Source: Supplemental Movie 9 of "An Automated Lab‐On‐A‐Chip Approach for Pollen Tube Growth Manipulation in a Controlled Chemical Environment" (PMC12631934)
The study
The authors grow single lily (Lilium longiflorum) pollen tubes in a microfluidic chip where parallel streams of growth medium with different calcium levels flow side by side, and study growth in these calcium gradients.

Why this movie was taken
It is an example of the automated setup, in which software tracks the tube tip and the stream interfaces and adjusts pump flow rates, at constant total flow, aiming to place an interface at the tip. Middle stream: 130 µM calcium (optimal medium); side streams: 10 mM. Fluorescence microscopy, shown in grey: Calcium Green-1 AM stains calcium inside the tube; Fluo-3 reports free calcium in the medium and marks the side streams. Tracker overlays, as inferred from the methods: white box, region of interest around the tip; black line, tube centreline; white dots, sampled interface points. It opens with a title card. Playback is 50x; a frame counter but no clock is printed. No scale bar; the main channel is about 400 µm wide.

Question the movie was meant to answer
How do the stream interfaces and the tube tip move relative to each other under automated control, and how does the tube grow meanwhile?

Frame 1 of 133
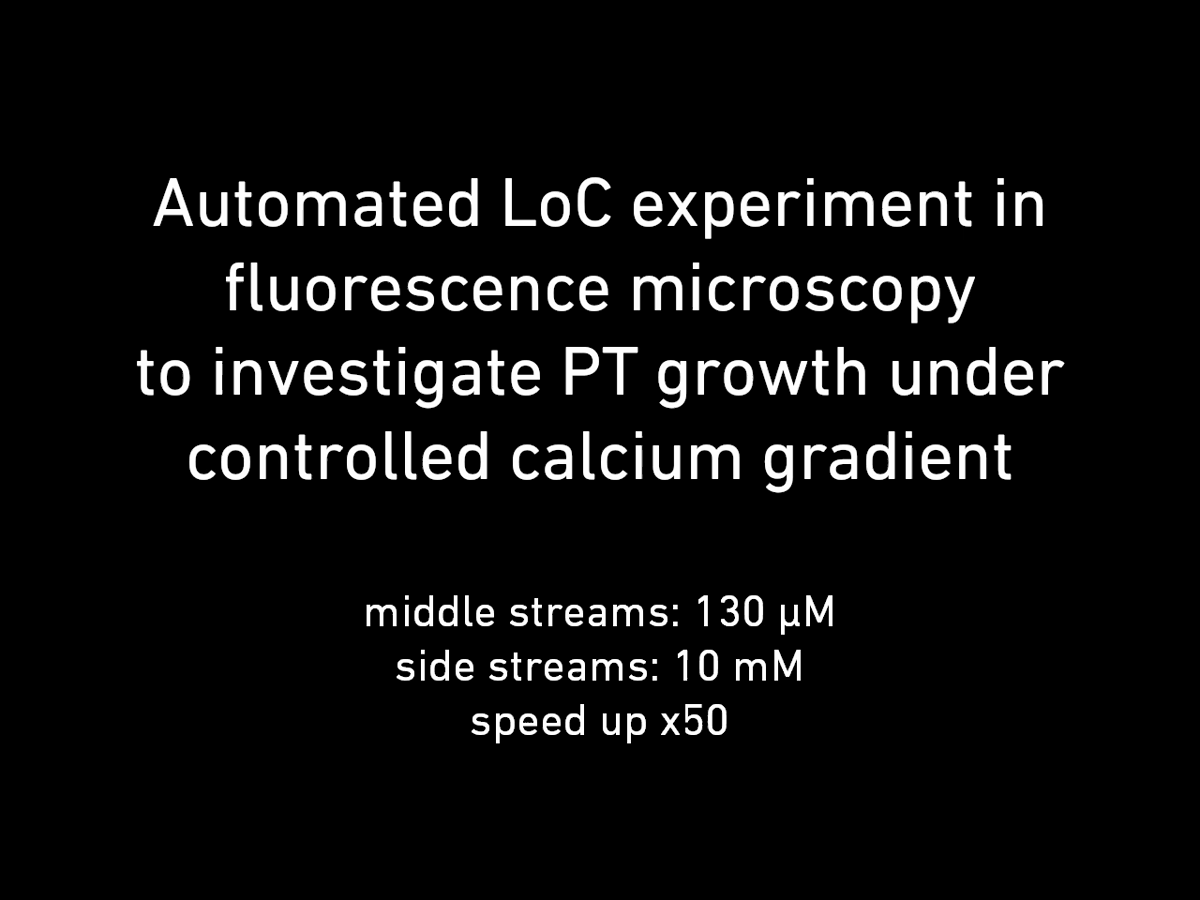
A lily pollen tube is a single cell that elongates only at its dome-shaped tip, and in the plant it carries the sperm cells to the ovule. From other work, turgor stretches the soft apical wall while vesicles, delivered along actin, add membrane and pectin there. Calcium enters through channels at the apex and maintains a steep tip-high cytosolic gradient, often thought to guide secretion and actin turnover, although in oscillating lily tubes the calcium rise follows secretion and growth [PMC5371762]. Calcium outside the cell also crosslinks acidic pectin and strengthens the wall [PMC5371762], so too little or too much probably slows growth.

This experiment sets a growing tip against a boundary between optimal medium, 130 µM calcium, and side streams at 10 mM, about 77 times higher. Laminar streams mix mainly by diffusion, so a tip at the interface could meet different calcium levels on its two flanks. The tube might turn, slow, or keep its course if its internal calcium control buffers the difference. Calcium Green-1 will report calcium inside the tube, though its brightness also depends on dye loading and cell thickness, while Fluo-3 marks the high-calcium streams.

This frame is only the title card, confirming the two concentrations and 50x playback. It shows no cell or stream, so the tube's starting growth state and its position relative to the interfaces remain unknown.

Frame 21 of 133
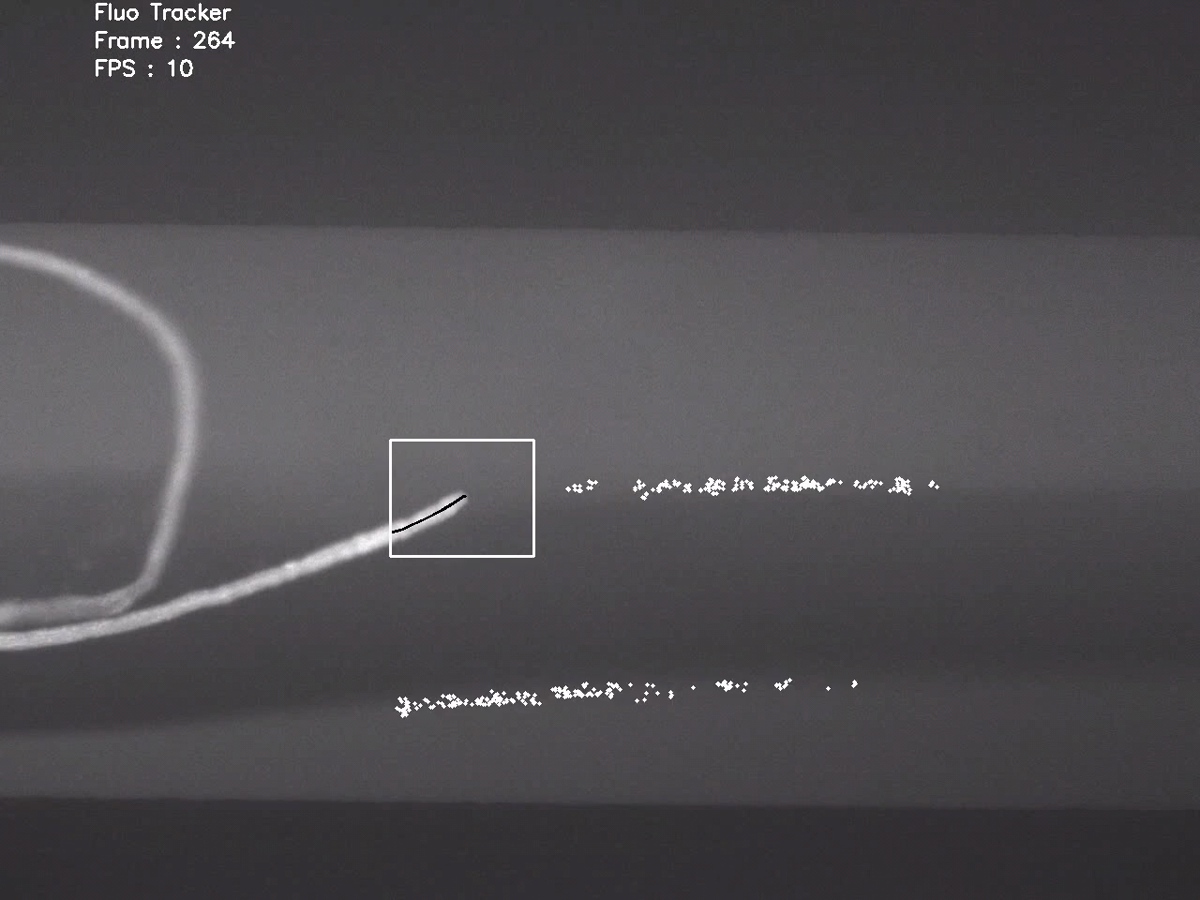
The tip is about to meet the calcium step. It still lies in the 130 µM stream, but it has come to within roughly a tube's width of one interface, where Fluo-3 brightens into 10 mM medium. One flank of the apical dome probably already sees more calcium than the other, because diffusion blurs the boundary. The interface was sampled only ahead of the tip, so the exact exposure is uncertain.

The shank leading to the tip slants gently toward that interface. Since only the apex extends, the shank's shape mostly records past growth direction, though flow can also bend it. With no earlier view, this slant is not evidence of attraction to calcium.

Calcium Green-1 fills the shank brightly, without a resolvable tip-high gradient; the centreline covers part of the apex, and thickness and dye loading affect brightness. A second, looping stretch crosses into high calcium upstream or behind the tip; whether it belongs to this cell is unclear. Growth rate cannot yet be judged.

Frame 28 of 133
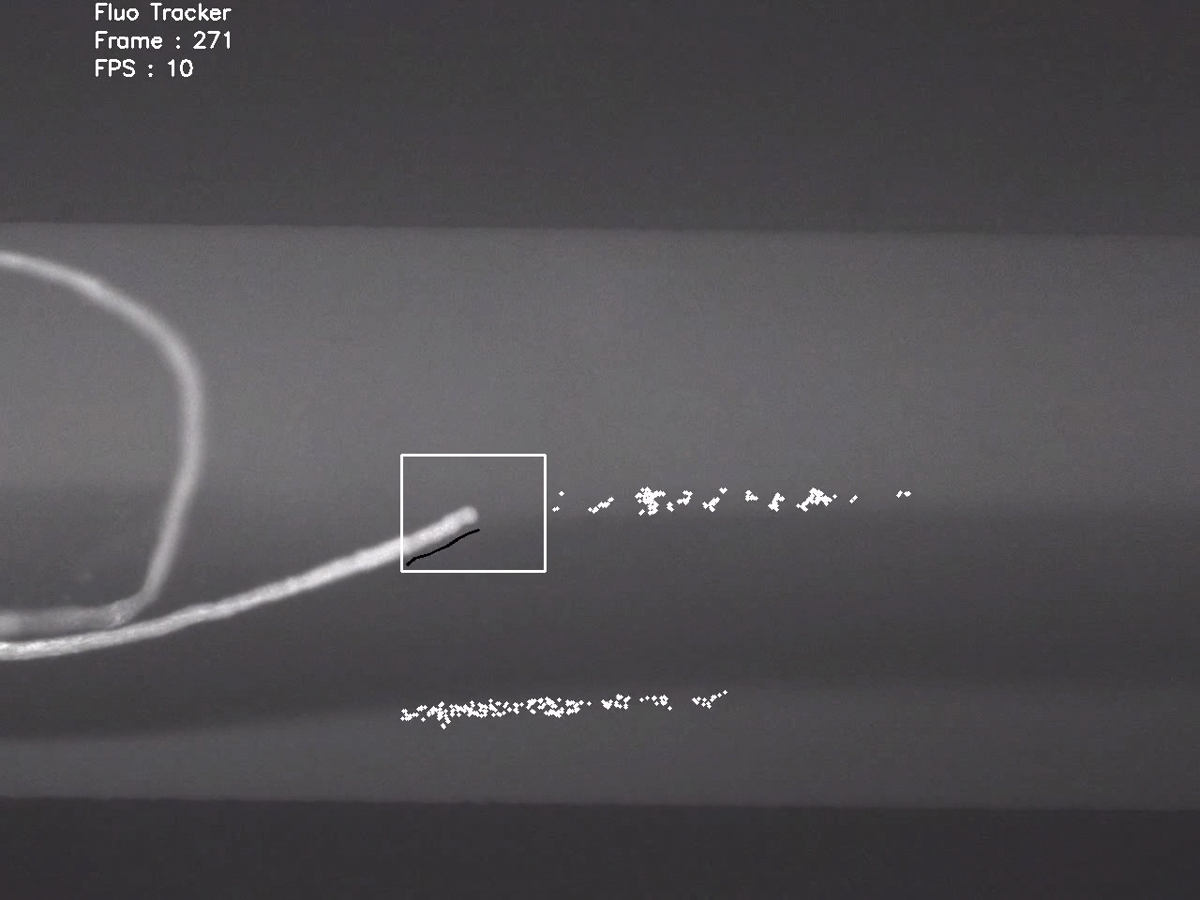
The tube probably creeps forward by tip growth before a change in flow carries it sideways. Until just before the current frame, the apex advances by a small, steady amount, about 4 µm if the lit channel is 400 µm wide, while the shank drifts only 2–3 µm toward the middle stream. Meanwhile the sampled interface shifts about 10 µm the same way and lines up with the apex, so the dome probably straddles the calcium step, though diffusion leaves its exact exposure unknown.

The whole visible tube then swings abruptly away from that interface, by roughly 10 µm or most of a diameter near the tip and about half that farther back, while the channel walls stay put. The looping stretch moves too and the Fluo-3 edge jumps about 5 µm the same way, so this is passive displacement, probably from a flow adjustment, rather than a turn away from calcium. The shank is a flexible, turgid cylinder that flow can bend. The apex now sits back in lower-calcium medium, at the interface's edge. The displaced centreline uncovers the apex, where Calcium Green-1 still shows no clear tip-high gradient.

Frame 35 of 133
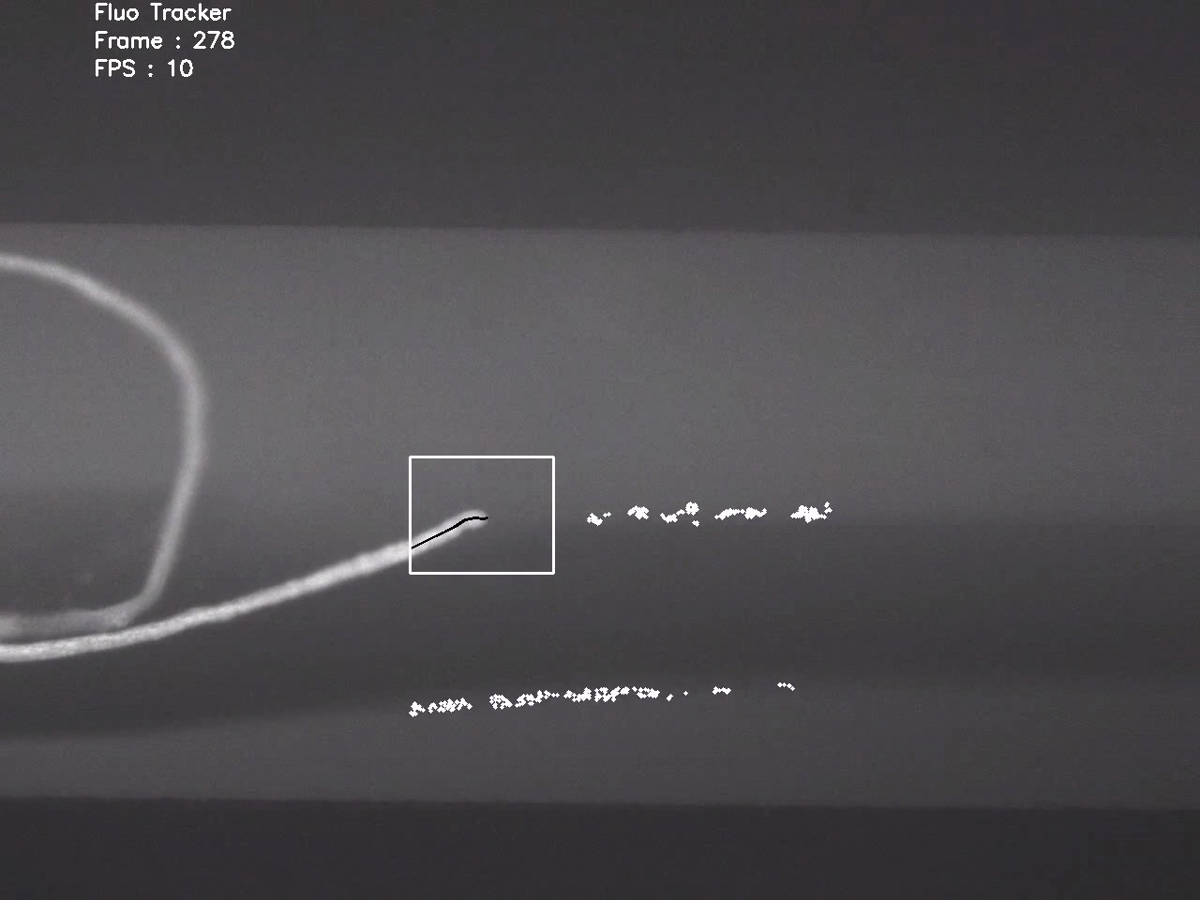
The tube keeps elongating after the sideways jolt, but in a new direction: the apex had been growing at roughly 25° toward high calcium and now advances almost straight along the channel. It gains about 6 µm on the same approximate scale. The shank and looping stretch only settle another 1–3 µm sideways, mostly at once, so the later forward gain is mostly new wall laid down at the dome.

Both interfaces move inward, narrowing the 130 µM stream. This fits the controller giving more of the fixed total flow to the side streams. The nearer interface comes almost level with the apex, bringing the calcium step to the tip rather than the tip growing into it.

The shank keeps its old slant while the wall just behind the apex levels out, so the change of course starts at the tip, at about the time of the jolt and just after the dome met the calcium step. The cell may be redirecting secretion along the dome in response to calcium or to being moved, but drag on the soft tip could also bend it. Calcium Green-1 shows no clear new calcium rise at the tip.

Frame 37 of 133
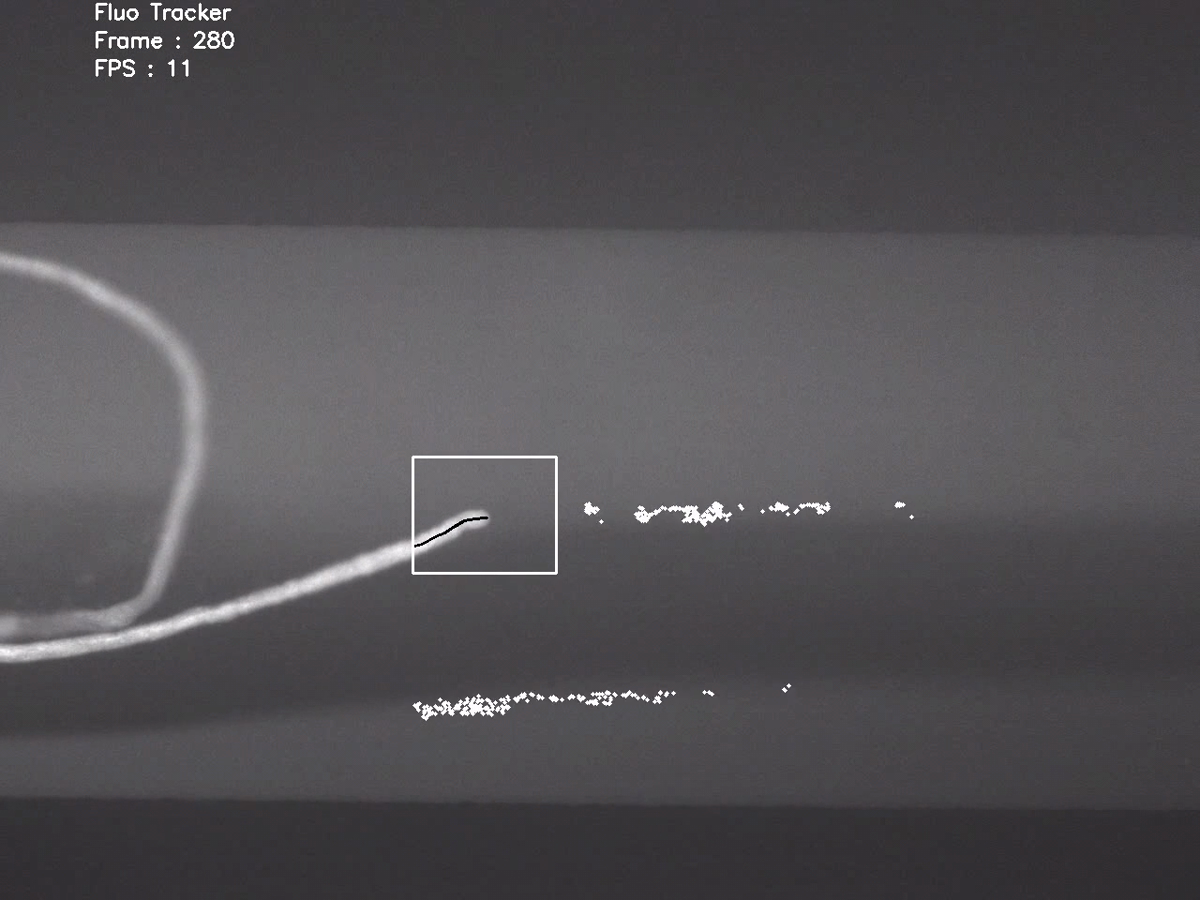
The tube is in a brief quiet spell, with the apex still at the edge of the calcium step. At most it gains a micron or two on the approximate scale used earlier, too little over so short a time to separate growth from tracking jitter. The shank and looping stretch hold still, so the flow is not visibly bending the cell further.

The newest stretch keeps its bend toward the channel axis. Because the bend persists while the shank is at rest, it is less likely to be a passing flicker of drag, though steady flow could still hold it there.

Both sampled interfaces lie perhaps a few microns farther outward, about as much as their scatter, so the inward squeeze of the 130 µM stream has at least paused. Calcium Green-1 shows no new change at the tip. This is too short to tell whether the cell tolerates the step or has yet to respond.

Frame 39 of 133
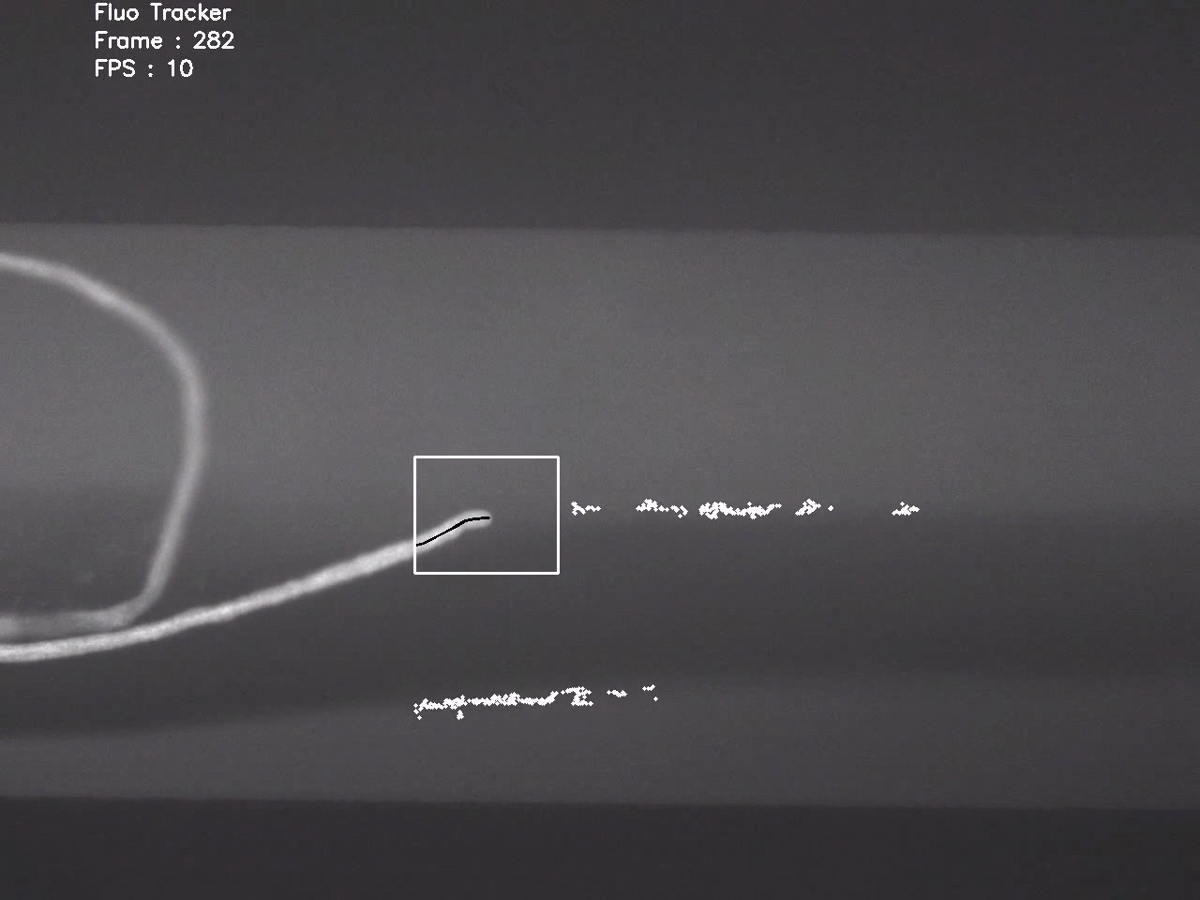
The tube is probably still elongating slowly, with its apex at the edge of the calcium step, but nothing here counts as a response to it. The tip gains another micron or two on the approximate scale, while the shank and looping stretch stay still. That is close to tracking jitter, but it is in the same forward direction as before, so slow growth is more likely than drift of the whole cell.

The sampled points of the nearer interface run beside the dome's high-calcium flank, within about half a tube width of its centreline. They move no more than their scatter, as do those of the farther one, so the tip's exposure is essentially unchanged.

The newest stretch keeps its bend without sharpening, and Calcium Green-1 shows no new rise at the tip. Over so short a spell, that cannot distinguish buffering by the cell from a response still to come.

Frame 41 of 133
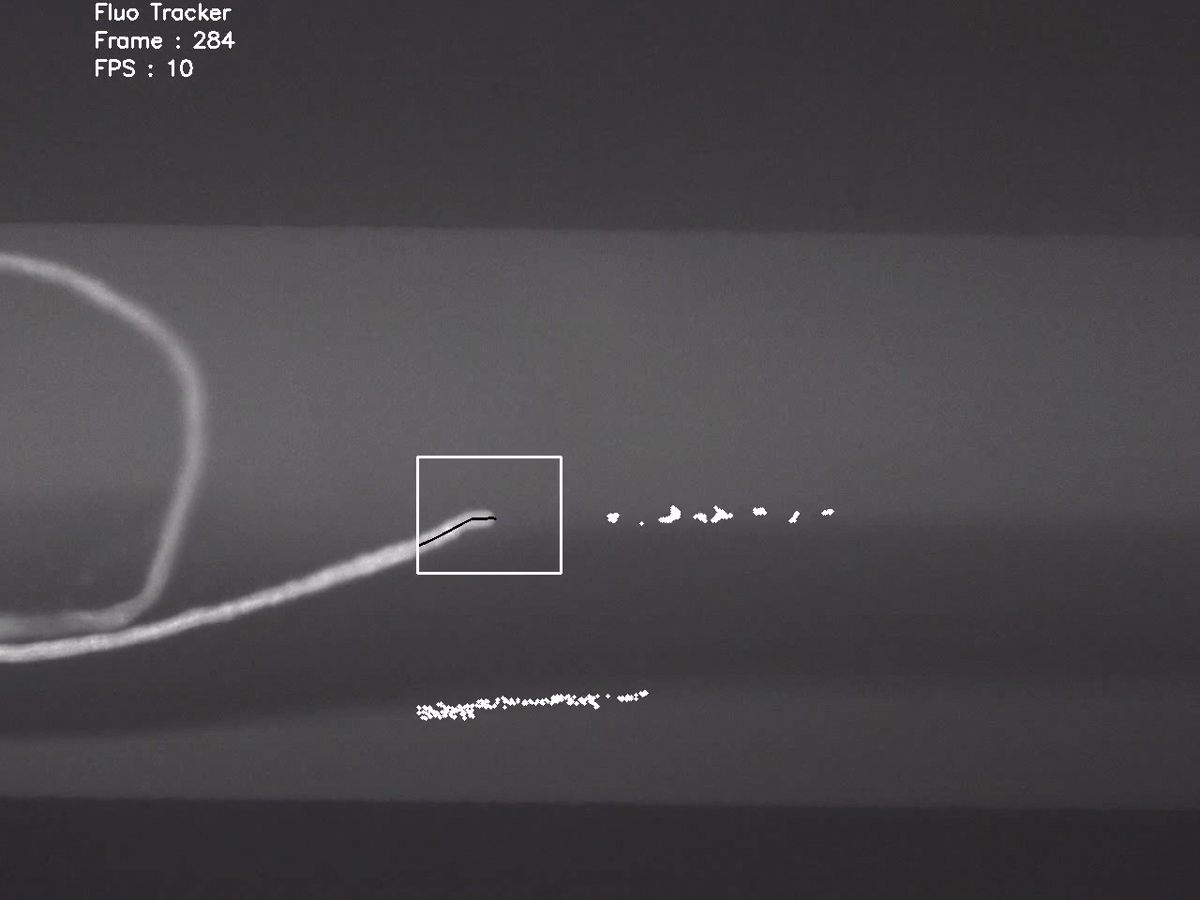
The tube probably keeps elongating slowly while the calcium step is brought closer to the middle of its tip. The apex gains about another 2 µm on the approximate scale, with the shank and looping stretch still. This third small forward gain in a row makes growth more convincing than tracking jitter.

The nearer interface moves roughly 4 µm toward the 130 µM stream over two successive frames, so its samples now line up almost with the dome's centreline instead of lying on the high-calcium side. The farther interface shifts little, perhaps slightly outward, so this may be a small sideways shift of the middle stream more than renewed squeezing. The sampled points all lie ahead of the apex, so its own exposure is extrapolated, but its two flanks probably face different calcium levels.

The newest stretch still runs along the channel, without a clear turn toward either stream. Calcium Green-1 shows no new rise at the tip, though the overlay hides part of it.

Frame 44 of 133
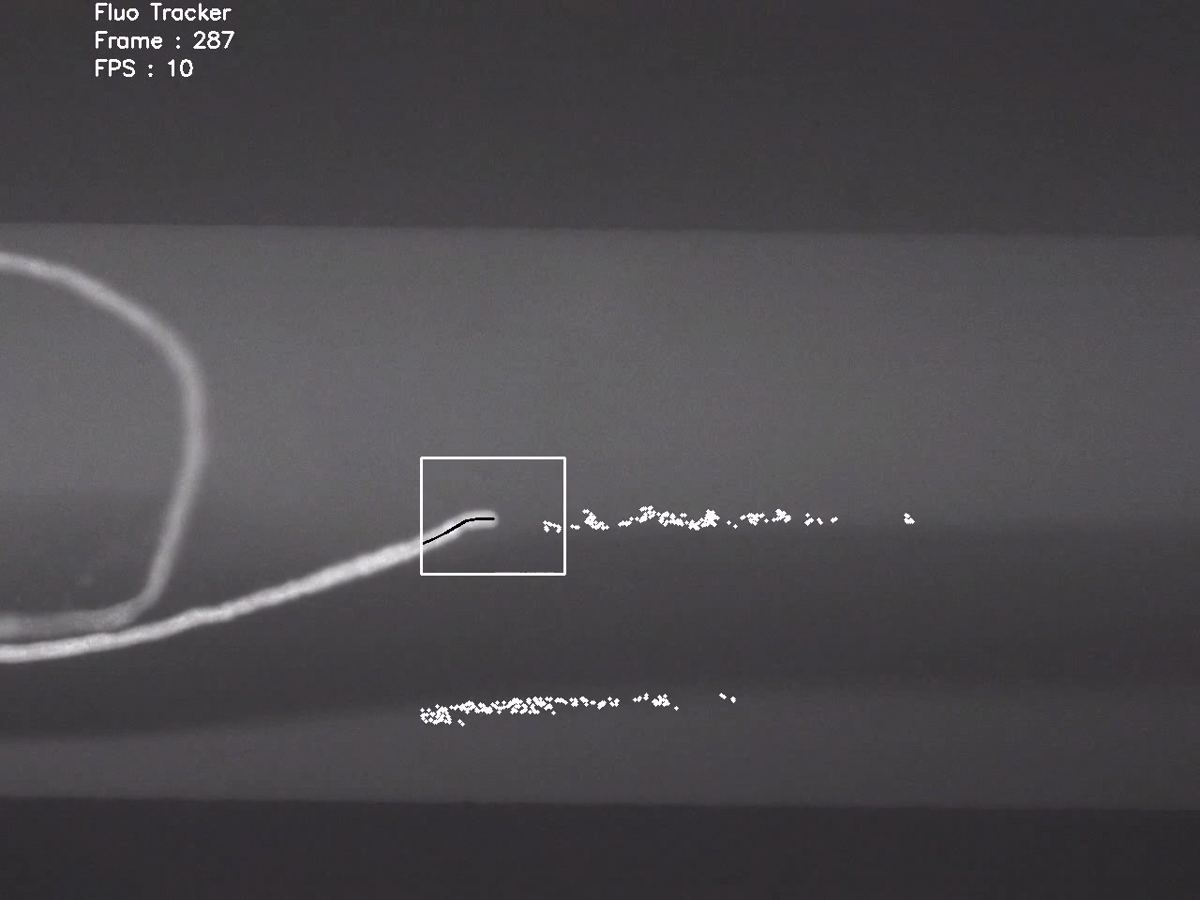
The tube probably keeps elongating slowly along the channel with its apex at the calcium step, so meeting the step has not stopped growth. The dome gains nearly 3 µm on the approximate scale, while the shank and looping stretch stay put, again pointing to extension at the apex rather than drift of the cell.

The nearer interface is now sampled to within about 30–40 µm of the apex, less than half the earlier gap. It creeps another 3–4 µm toward the middle stream, and both its samples and the Fluo-3 edge now lie level with the dome or slightly to its low-calcium side, strengthening the view that the flanks face different calcium levels. The farther interface stays within its scatter.

The newest stretch still runs along the channel, so the cell shows no fresh turn toward either stream. The centreline now stops just short of the apex, where Calcium Green-1 is no brighter than in the shank. That gives no sign of calcium flooding the tip, although a thinner dome or weak resolution could hide a local rise.

